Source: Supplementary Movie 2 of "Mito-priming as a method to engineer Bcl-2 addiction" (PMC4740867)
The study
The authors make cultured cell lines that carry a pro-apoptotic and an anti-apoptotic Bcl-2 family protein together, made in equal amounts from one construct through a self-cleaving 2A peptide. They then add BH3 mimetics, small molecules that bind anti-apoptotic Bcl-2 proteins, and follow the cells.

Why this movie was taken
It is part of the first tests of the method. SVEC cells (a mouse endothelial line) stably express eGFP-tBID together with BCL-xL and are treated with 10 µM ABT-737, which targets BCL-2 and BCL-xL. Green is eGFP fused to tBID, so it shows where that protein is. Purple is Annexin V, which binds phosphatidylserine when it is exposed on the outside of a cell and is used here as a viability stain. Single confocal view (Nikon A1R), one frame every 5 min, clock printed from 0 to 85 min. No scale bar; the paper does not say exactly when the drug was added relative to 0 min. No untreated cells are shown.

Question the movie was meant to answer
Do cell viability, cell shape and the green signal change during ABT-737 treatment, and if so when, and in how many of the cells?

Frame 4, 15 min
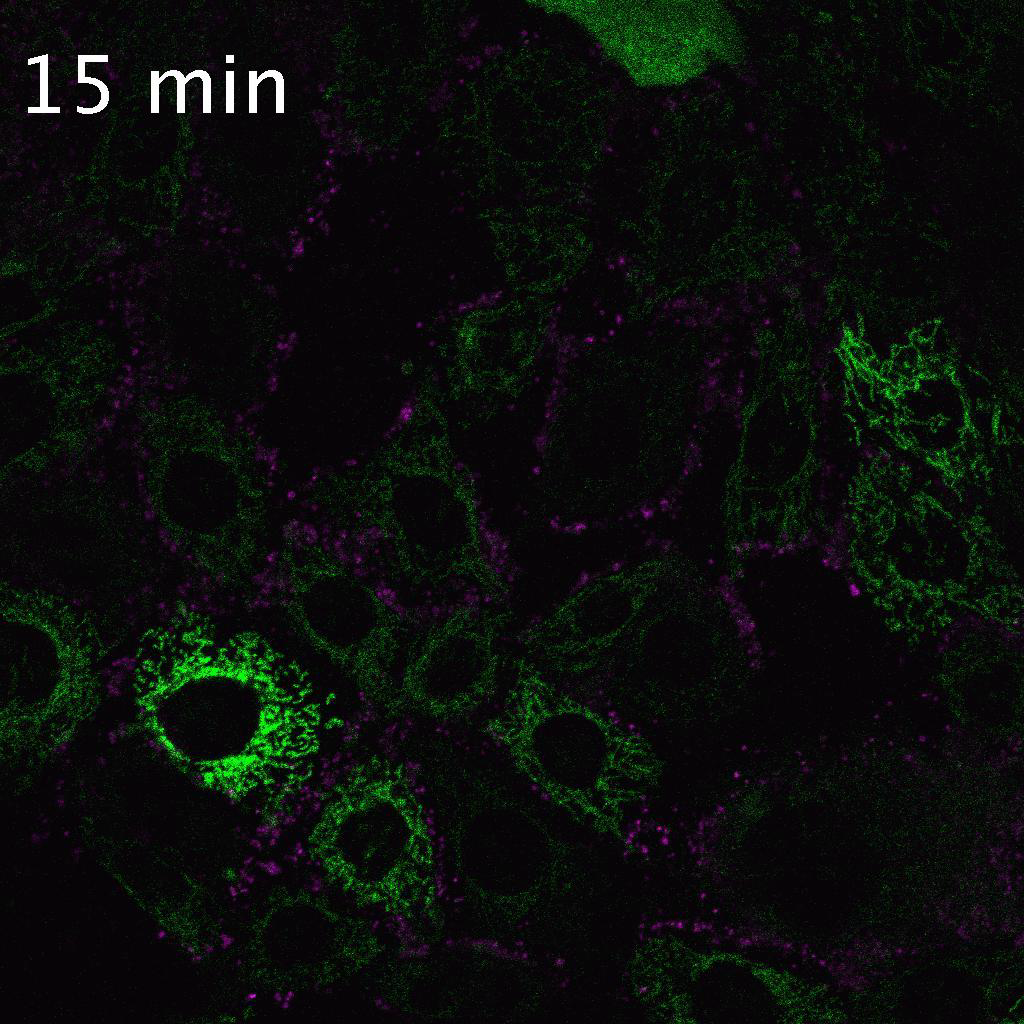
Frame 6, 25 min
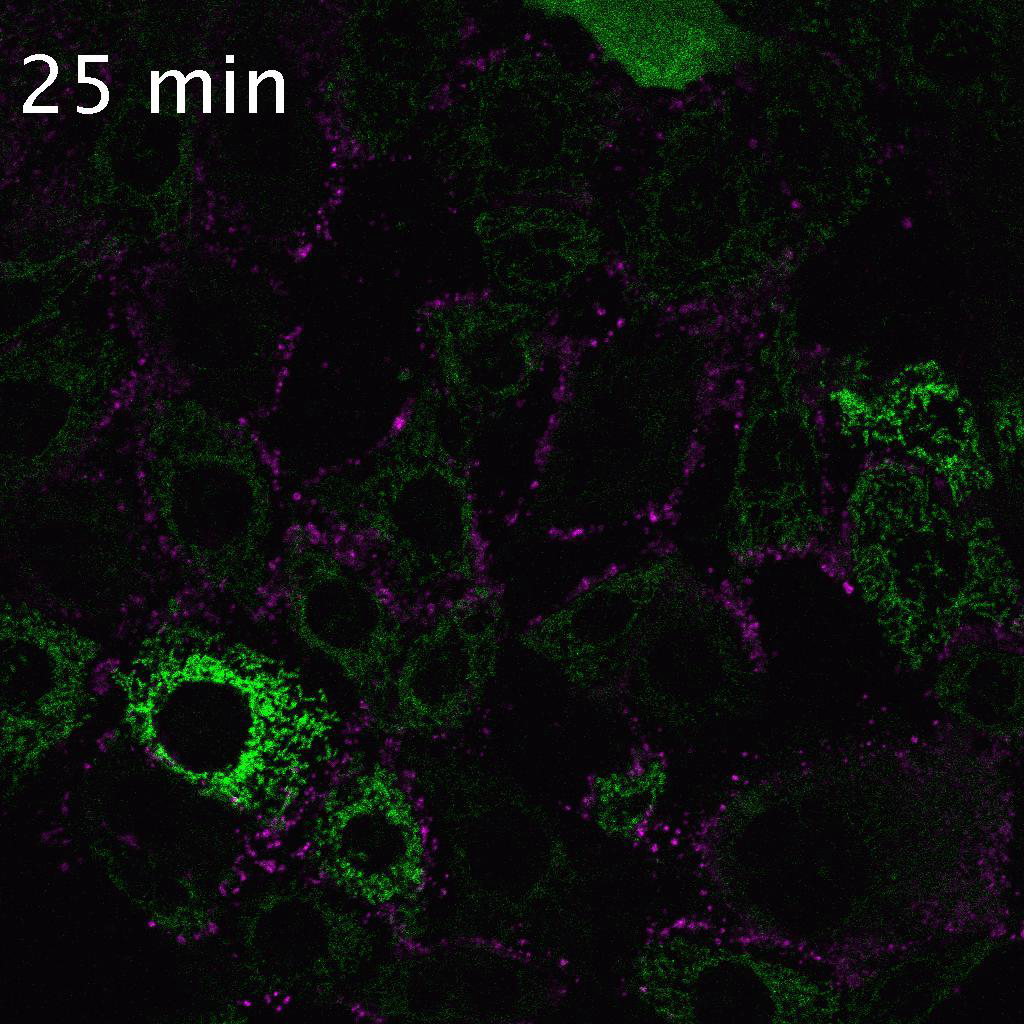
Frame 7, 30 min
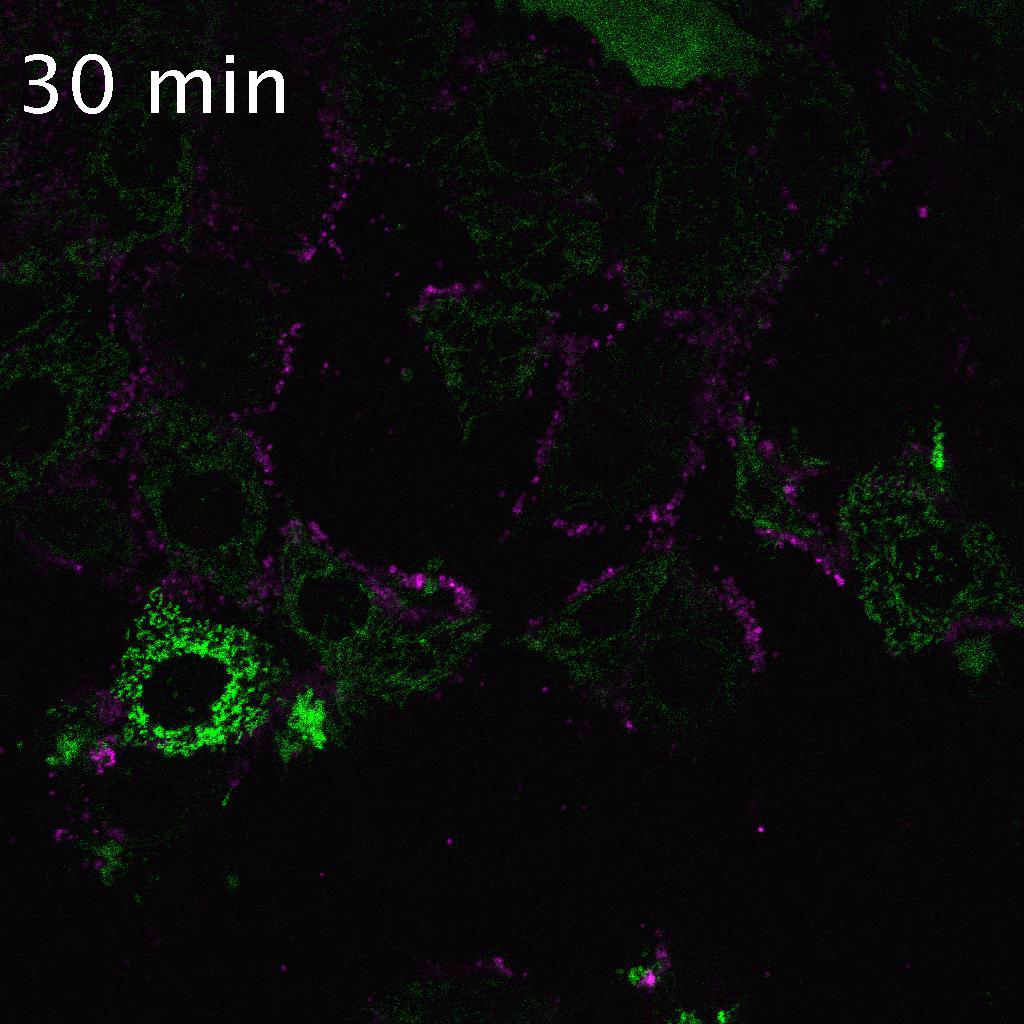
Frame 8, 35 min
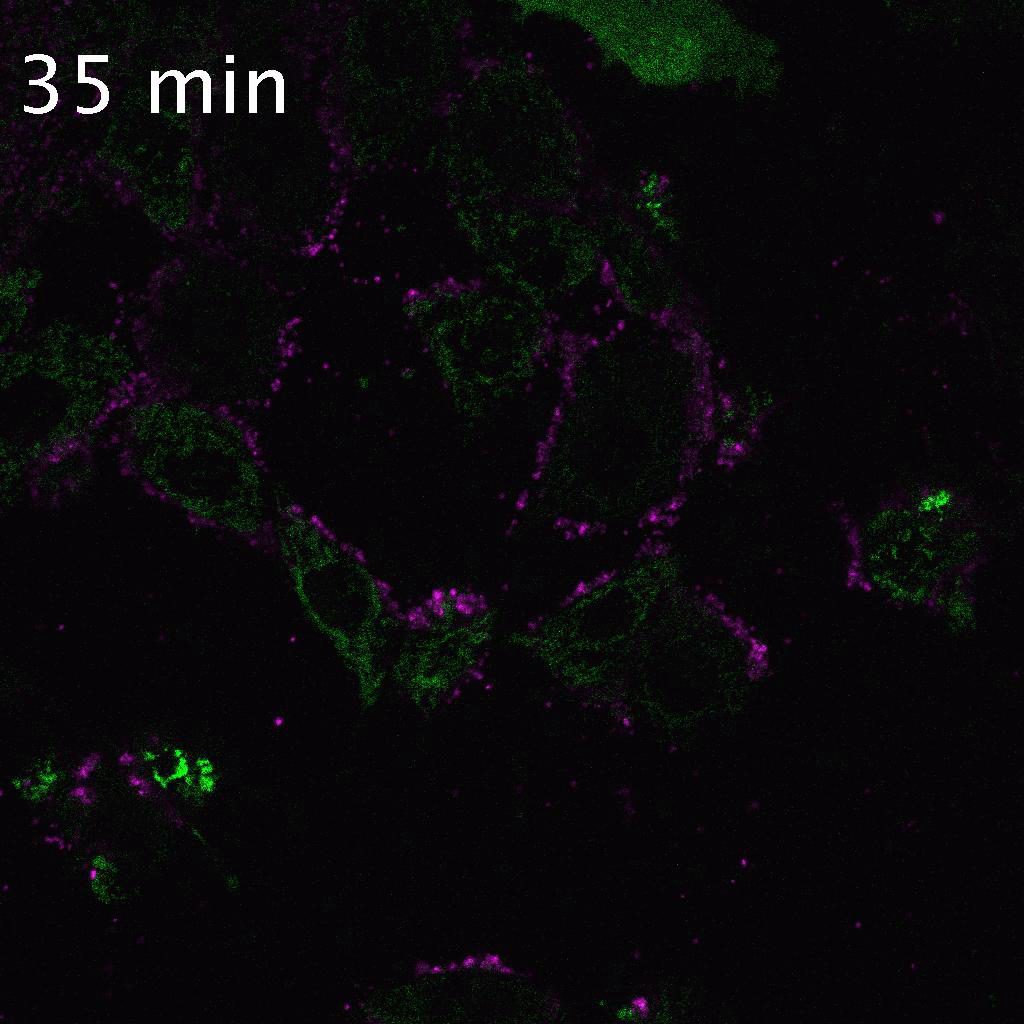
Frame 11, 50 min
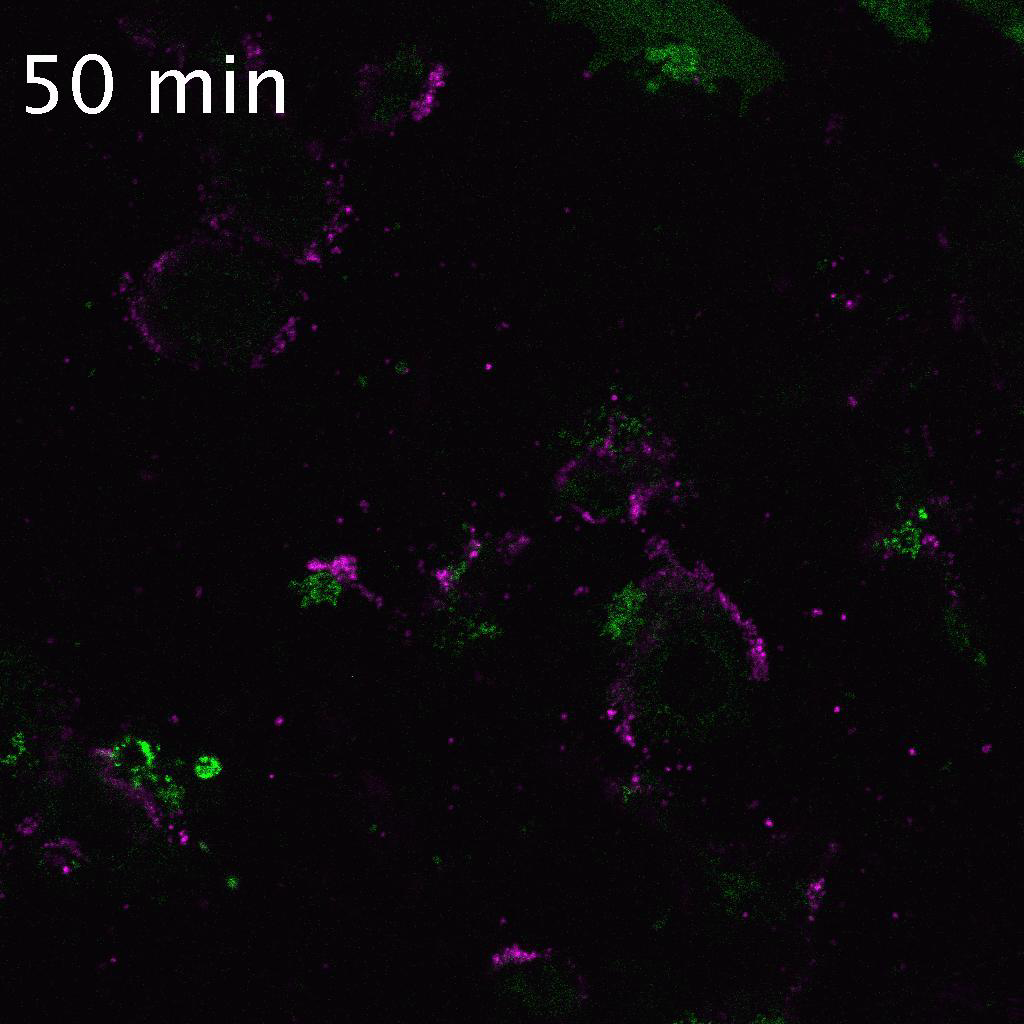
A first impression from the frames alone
Collapse may be partly a cohesive recoil of a cell sheet rather than many independent contractions. Seen: most of the lower field empties between 25 and 30 min, with few remnants left in the original footprints. The brightest cell's neighbour becomes a clump roughly one cell width away, against the still-spread brightest cell, and then joins its remnant at 35 min. Cells facing the new gap narrow. Inference: dying cells may stay joined, be hauled toward neighbours still attached, and pull others off, so spatial neighbours lose form together. In that case collapse time would overstate synchrony of BAX/BAK triggering. A shared drug threshold, or remnants leaving the section, also explains much of this.

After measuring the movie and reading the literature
Sheet-like collapse of dying cells remains unproven
A patch of dying cells disappeared within five minutes, but only 1 of 5 reliably tracked cells beside the lost patch clearly shifted away from it, so at most a few neighbours pulled on one another and nothing shows that pulling set the time of death.

The tests that this claim needs most came out against it or could not be run. If a sheet under tension recoiled, cells all around the new gap should shift away from it. From 25 to 30 min only 1 of 5 reliably tracked border cells clearly did so, the brightest cell, by 43 px; another moved 11 px sideways, and three stayed within their usual jitter. Collapse times among 32 cells are not clustered beyond chance, although the test is weak. MOMP timing in the same cells, blocked ROCK, weakened junctions and a matched sparse culture are not available.

What is seen. The lower band loses its green coverage, 40% to zero, in one step, without a stage or focus jump. Ten of 32 scored cells collapse in that step. The brightest cell's lower neighbour is replaced by a bright clump about 137 px away, against the still-spread brightest cell, and both end in one remnant cluster at 35 min. The identity is inferred across one gap. About three cells of the lower-left cluster narrow; cells on the right of the gap do not.

What is left for pulling. Of 16 visible remnants with spread neighbours in range, 12 lie toward those neighbours (p=0.006); the same test against all neighbours, spread or not, gives p=0.14. The effect weakens to p=0.05-0.09 with other reasonable choices. Marks were not blinded and vanished remnants are missing. The brightest cell's remnant goes the other way.

What explains most of it. Annexin-positive area rises around 30 of 30 scored cells by 20 min, and 28 of these collapse after 25 min, though overlapping circles mean these are not independent. In Movie 3 two sparse cells lose SMAC-green overlap, one only partly, before shrinking. This fits a shared trigger followed by retraction and loss of grip. Some material probably lifted out of the section: a clump returns near its earlier site by 60 min. A fluid disturbance is not excluded.

Verdict. The emptying and the bright pair are real; recoil of a sheet is not established, and local tugging in one cluster is possible. Whether coupling exaggerates synchrony cannot be told from one field at 5 min steps.

Print. Figure 1, Supplementary Figure 1 and the text say nothing about it. The nearest paper, PMC12528690, already describes BH3-mimetic retraction of single cells. Only hauling of joined neighbours would be new.

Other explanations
1. Independent cell retraction with a shared trigger: about 60%, see above. Movie 3 supports it only modestly: both of 2 labelled cells lose SMAC-green correlation by 10-15 min (0.90 to 0.66, incomplete; 0.60 to 0.10) and shrink from about 20 min, without a sheet; but one drifts about 95 px, so they are not a clean no-contact control.
2. Remnants lifting out of the optical section: likely contributes (about 60%, not exclusive). A clump present at 25 min (peak 104) is gone at 30 min (peak 8), and a clump reappears near the site at 50-60 min (53, then 193). Same identity is not proven. Because rounded cells detach readily, its loss does not by itself show sheet peeling; I withdraw that argument.
3. Position gradient (drug, density, focus tilt, or a front): collapse frame against y, rho -0.54, p=0.004, n=26; one field cannot separate these.
4. Reporter dose: rho -0.37, p=0.04, n=32; not within 26 cells collapsing by 45 min, rho -0.14, p=0.51.
5. Fluid disturbance between frames: about 10%, cannot be excluded.
6. Stage or focus jump: rejected.

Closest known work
Nearest, opened in part: PMC12528690. Same: ABT-737 with S63845 makes adherent cells, including HUVEC, retract, with Annexin-positive remnants; ROCK1 is needed for normal retraction. Differs: single-cell account, no neighbour hauling in passages read. Left as new: only whether retracting cells drag joined neighbours.
PMC13274700, opened in part: living fibroblast layers peel from edges and contract as a sheet; no apoptosis.
PMC12402285, opened in part: delaminating fly cells deform their neighbours; single cells in an embryo.
PMC12247696, opened in part: injured Annexin-positive cells are extruded from epithelial monolayers as neighbours extend; healthy neighbours.
PMC7810754, abstract only: neighbour actin in apoptotic extrusion.

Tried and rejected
My first version said that shifts fell off inward from the gap: withdrawn, since three of the cells I had called further away border lost cells and did not move; distance against shift gives rho -0.48, p=0.095, including one cell lying under the printed clock (correlation 1.00), which is invalid for tracking. Clustering beyond a gradient. Annexin area as a predictor of collapse time: rho -0.42 at 0 min, -0.16 at 25 min. Mitochondrial length: noisy. Phase correlation after 25 min: unreliable. Comparing synchrony of Movies 1 and 2: readouts and drug times differ.

